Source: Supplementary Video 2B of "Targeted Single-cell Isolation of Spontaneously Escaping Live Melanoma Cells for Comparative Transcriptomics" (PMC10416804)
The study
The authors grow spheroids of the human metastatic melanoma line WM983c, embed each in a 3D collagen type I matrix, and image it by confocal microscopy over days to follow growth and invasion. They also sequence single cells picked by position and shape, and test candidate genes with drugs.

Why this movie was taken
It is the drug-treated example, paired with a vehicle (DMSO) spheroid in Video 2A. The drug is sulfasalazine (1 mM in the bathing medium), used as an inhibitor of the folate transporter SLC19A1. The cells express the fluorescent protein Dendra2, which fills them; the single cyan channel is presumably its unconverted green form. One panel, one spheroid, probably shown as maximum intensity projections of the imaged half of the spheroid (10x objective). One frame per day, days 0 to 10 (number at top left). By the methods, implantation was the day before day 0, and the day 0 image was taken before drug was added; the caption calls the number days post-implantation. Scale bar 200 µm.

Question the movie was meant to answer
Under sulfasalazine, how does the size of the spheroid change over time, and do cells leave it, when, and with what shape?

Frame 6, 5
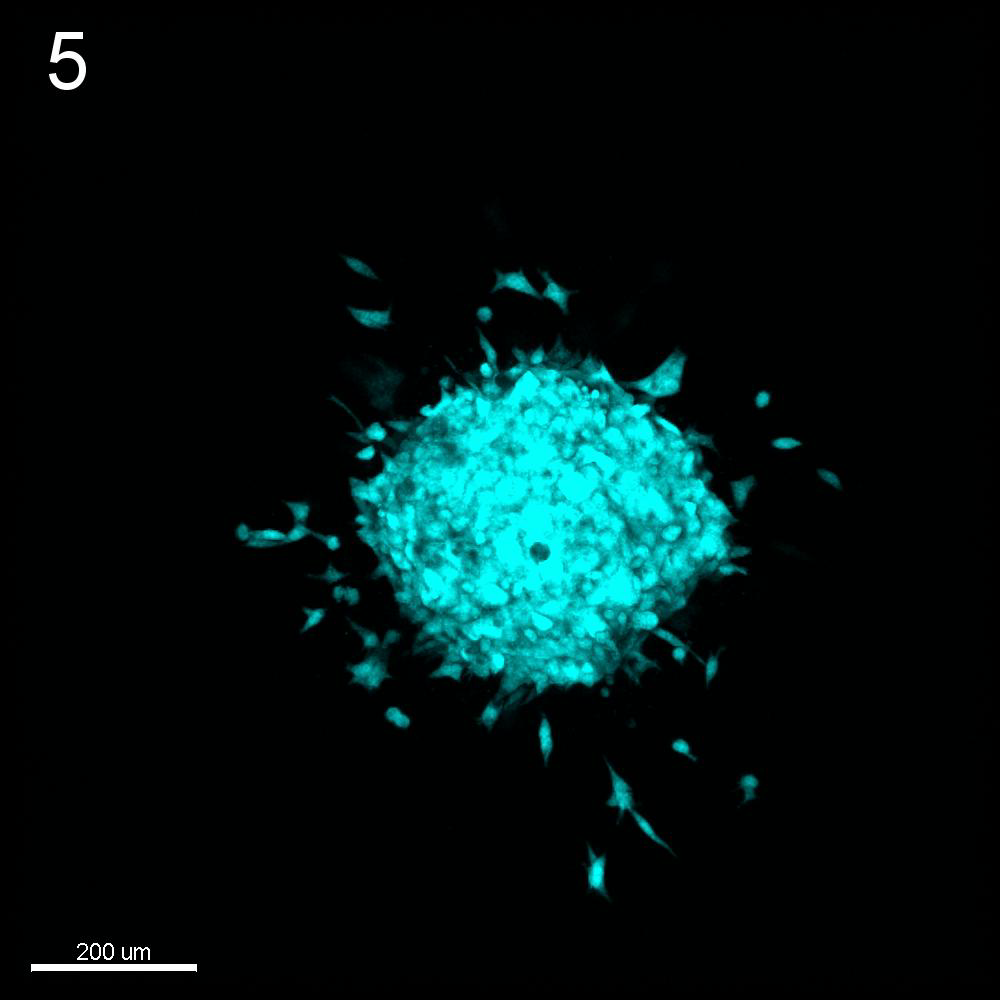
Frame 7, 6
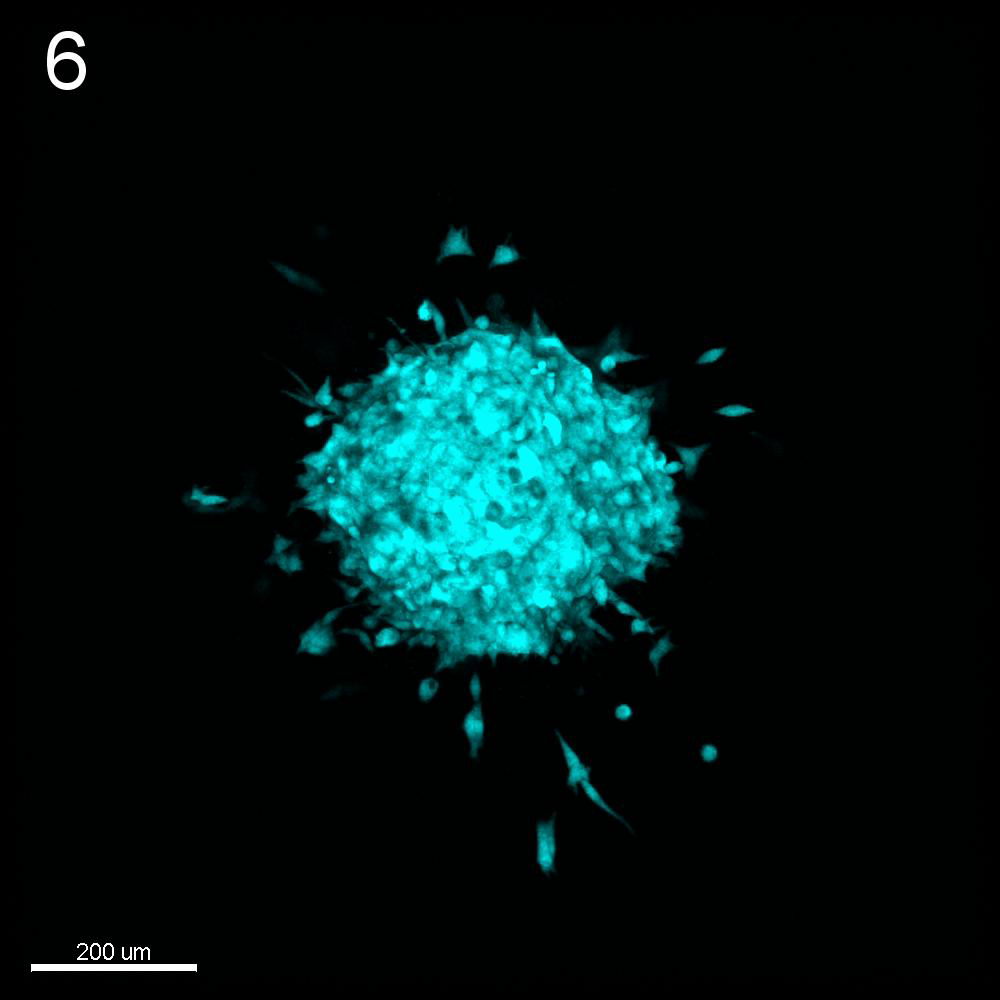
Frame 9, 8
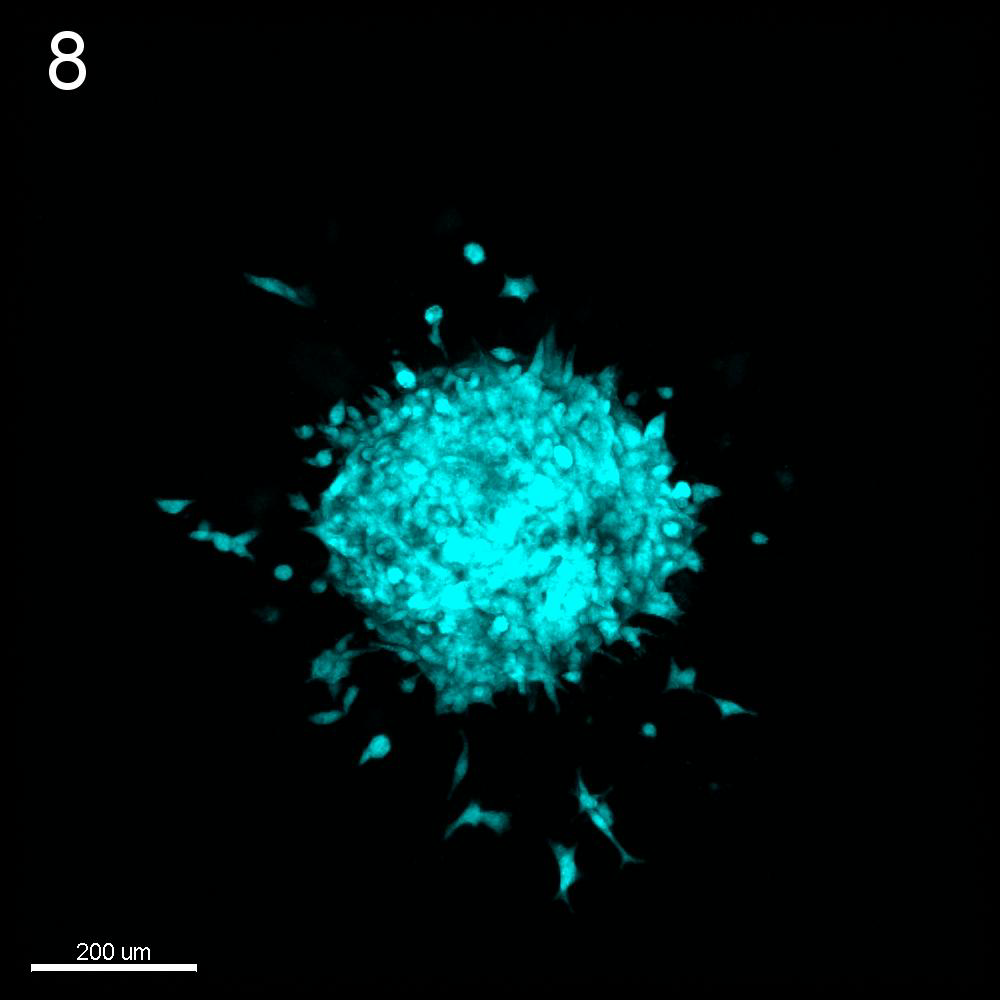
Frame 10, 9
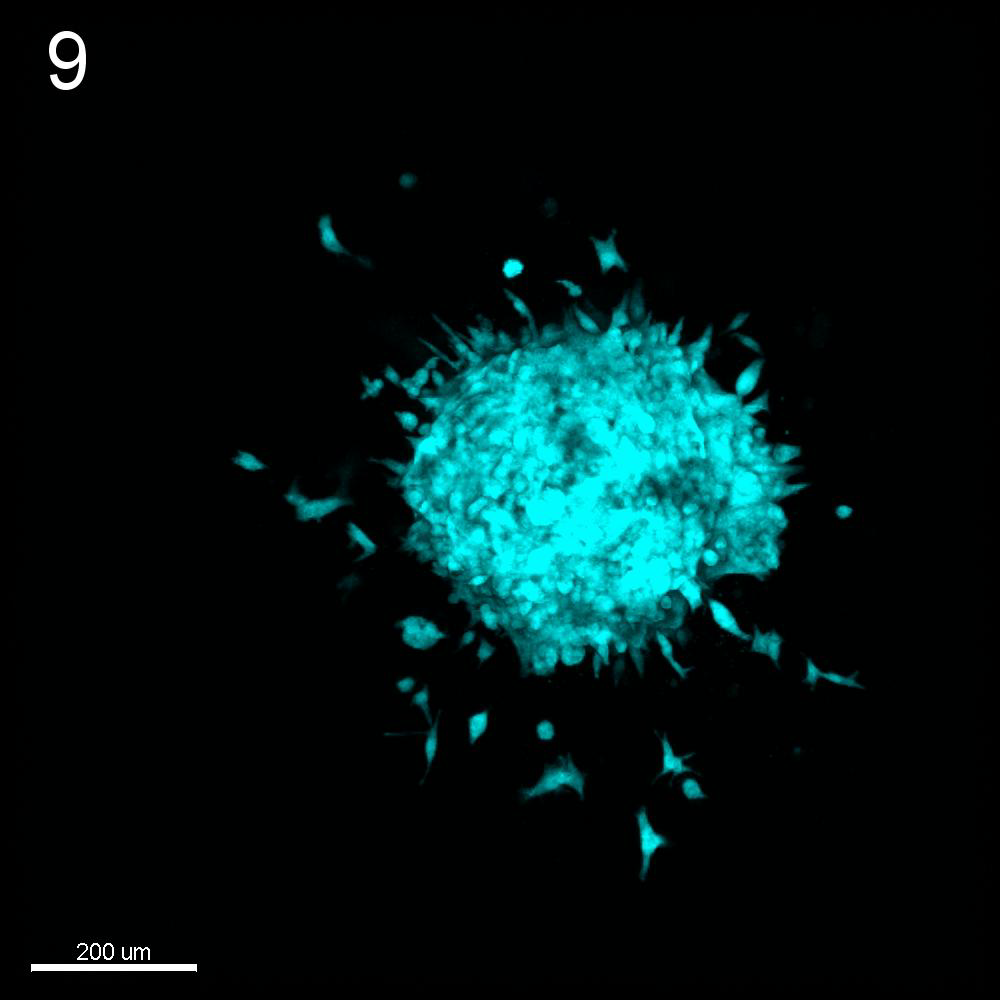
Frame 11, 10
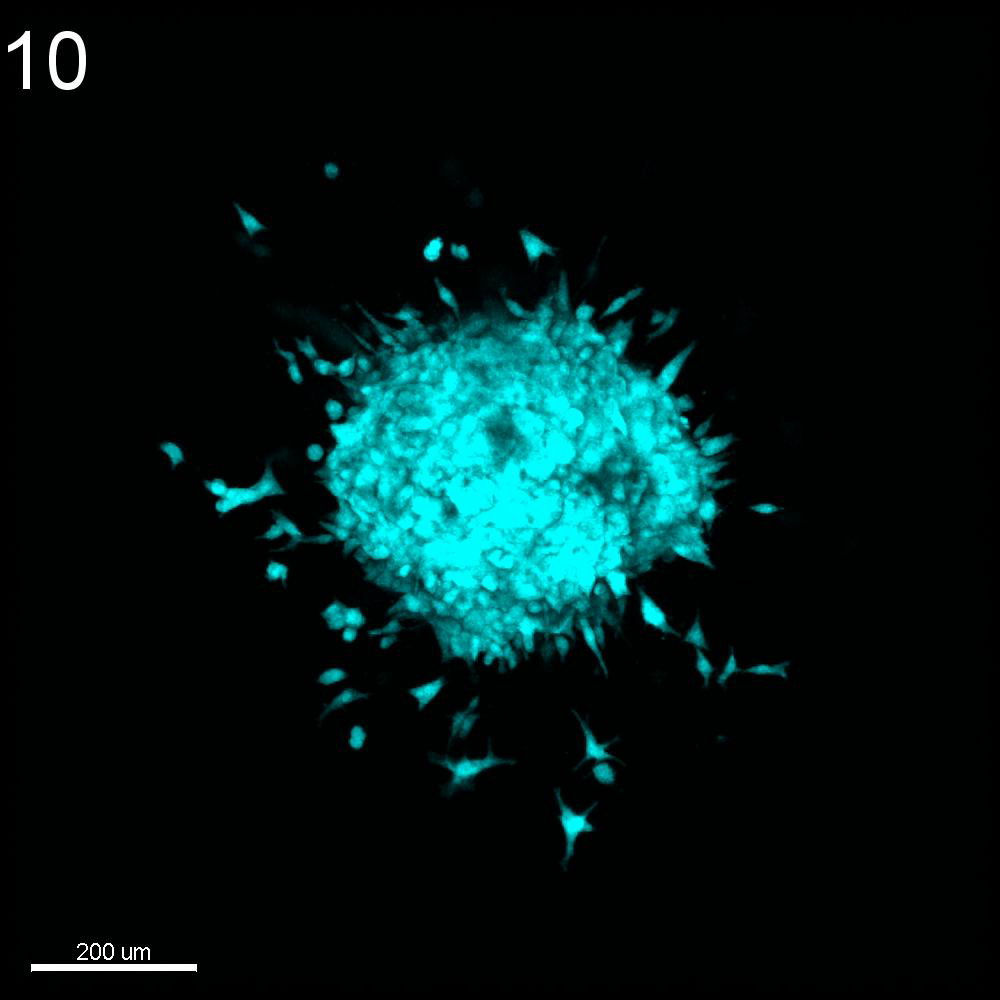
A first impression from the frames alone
The leading cell stops at about 225 µm for five days but stays alive and keeps reshaping its arms. Seen: after allowing for the sample's shift, a cell holds nearly the same place from day 5 to day 10. It goes from a compact spindle to a several-armed, dendritic outline. Its spindle neighbour and, from day 8, a many-armed cell nearby also hold position. Known: mesenchymal migration needs one dominant protrusion and a releasing rear. Inference: under sulfasalazine, protrusion seems to be uncoupled from displacement. Possible causes are lost polarity, failed rear release, metabolic or redox limits, or a differentiated, dendritic melanocyte-like state. The vehicle cells of Video 2A go about twice as far, so simple loss of outward cues is a weak explanation. Daily frames make cell identity probable rather than certain.

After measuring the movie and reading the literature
A leading melanoma cell parks but keeps reshaping
In one drug-treated melanoma spheroid, the farthest escaped cell stays within about 10 µm of one spot from day 5 to day 10 while it changes from a compact spindle to a several-armed star; some untreated cells also park for two or three days, so the drug cannot yet be blamed for the stop.

The test that this finding most needs, single-cell tracking in replicate drug-treated spheroids, cannot be run: there is one sulfasalazine movie, with daily frames. What follows concerns one leading cell.

An escaped melanoma cell might keep crawling, or round up and die. The farthest escapee here does neither. From day 5 to day 10 it stays 222-229 µm from the spheroid edge, with a net displacement of 6 µm, and holds its place relative to a neighbour as well as to the core. Meanwhile its outline opens from a compact spindle with short spikes to a star; solidity falls from about 0.9 to 0.6-0.7, also with thresholds scaled to its own brightness. Day 7 copies day 6, so five images carry this. That it is one living cell is inferred; random placement of other cells does not reproduce it (0 of 20,000).

The first reader proposed that the drug uncouples protrusion from displacement. Shape supports a difference: on day 10, 6 of 19 outer objects are multi-armed or irregular here and 0 of 36 in vehicle Video 2A, in line with the paper's lower sphericity. Stopping does not clearly differ. Over days 8-10, 3 of 9 far cells move under 20 µm with drug and 3 of 16 in vehicle. Over days 5-10, only 2 of 9 far drug cells could be linked at all, both parked; in vehicle, 2 of 6 were linked, neither parked. A round vehicle cell in Video 1A moves only 9 µm over days 3-6. Parking in the drug movie also occurs before day 5, and some sectors of its front still advance. The overall front does plateau while vehicle's goes from 252 to 459 µm, but that is one spheroid against one.

The paper prints these images (Fig. 6A) and reports unchanged speed from a mean distance that rises in both arms. That mean mixes old leaders with new arrivals and could hide parked cells; it neither shows nor excludes them. Only the imaged half is counted, so a lost cell may have left the volume.

Multipolar cells with poor net movement in 3D matrix are known, and protrusive, slow-growing EMT cells in collagen too; another study links fewer branches to less movement, against a simple rule. Cause, polarity, differentiation, redox and folate limits are untested.

I judge this a real single-cell event and a new case of a known kind. The replicate z-stacks could test whether low sphericity predicts low displacement; hourly imaging would exclude back-and-forth movement.

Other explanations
1. Ordinary cell-to-cell variation or local collagen obstacle, about 0.3. For: vehicle cells also park for short times; 6 of 9 drug cells linked over days 8-10 include movers of 21-35 µm. Against: the front plateau; 0 of 6 vehicle cells in 2A shown parked for five days, though 4 of those 6 were lost.
2. Different cells at one spot, under 0.1. Against: null 0 of 20,000, similar brightness and size. For: daily frames.
3. Axial movement hidden by projection, about 0.1; not testable.
4. Back-and-forth movement between frames, about 0.15; not testable; it could coexist with the best reading.
5. Dendritic melanocyte-like differentiation, folate or redox limits: no marker data, cannot tell.
6. Arms made by display or threshold: not supported at relative thresholds, though at 20% tips change only from 3 to 4.
7. Registration artefact: not supported by the neighbour vector or core radius change of about 12 µm.

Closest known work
Nearest outside the source: PMC3857815 (opened, passages): fibroblasts in synthetic matrix are multipolar, less directional, and fewer migrate than HT-1080 at similar speed. Same: multipolar shape with poor net movement. Differs: cell type, matrix, no drug, 6-hour tracks.
PMC10416804 (source, opened): same images, elongated shape and unchanged mean distance; no stationary multi-armed leader.
PMC3534040 (opened, passages): EMT-induced carcinoma cells extend marked protrusions and grow less in collagen. Differs: inducer, cell type, no leader stall.
PMC8002814 (opened, passages): p38 inhibitors switch rounded melanoma cells to elongated in collagen with raised differentiation markers. Differs: drug; no tracking in passages read.
PMC5893312 (opened, passages): depleting EB1 or dynein subunits lowers both 3D migration and branching; runs against 'more arms, less movement'.
PMC5620187 (opened, passages): sulfasalazine or another xCT blocker alone slightly inhibits motility in 2D gap filling.
Left as new: only that one far leader of a sulfasalazine-treated melanoma spheroid parks for days while gaining arms.

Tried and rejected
Chance overlap (null). Repeated frame: real for day 7 only. Threshold as source of arms. Core drift (neighbour vector).
Corrected from my first draft: the vehicle 2A left-hand group keeps its distance (252-269 µm) but its linked member moves 42 µm from day 5 to 10, so it is not strict parking. Vehicle 1A round cell moves only 9 µm on days 3-6, 25 µm by day 7.
Naltrindole round cell as parked: rejected, its link drifts 110 µm.
Freeze on all sides: rejected, west and north-west sectors moved 101 to 180 and 184 to 213 µm.
General slowdown under drug: links under 17 µm were days 5-6, 7 of 13 drug and 4 of 10 vehicle; days 9-10, 12 of 15 and 12 of 27; suggestive only, one spheroid each. Earlier parking in the drug movie: 1 of 4 far cells, days 3-6, so parking is not confined to after day 5.

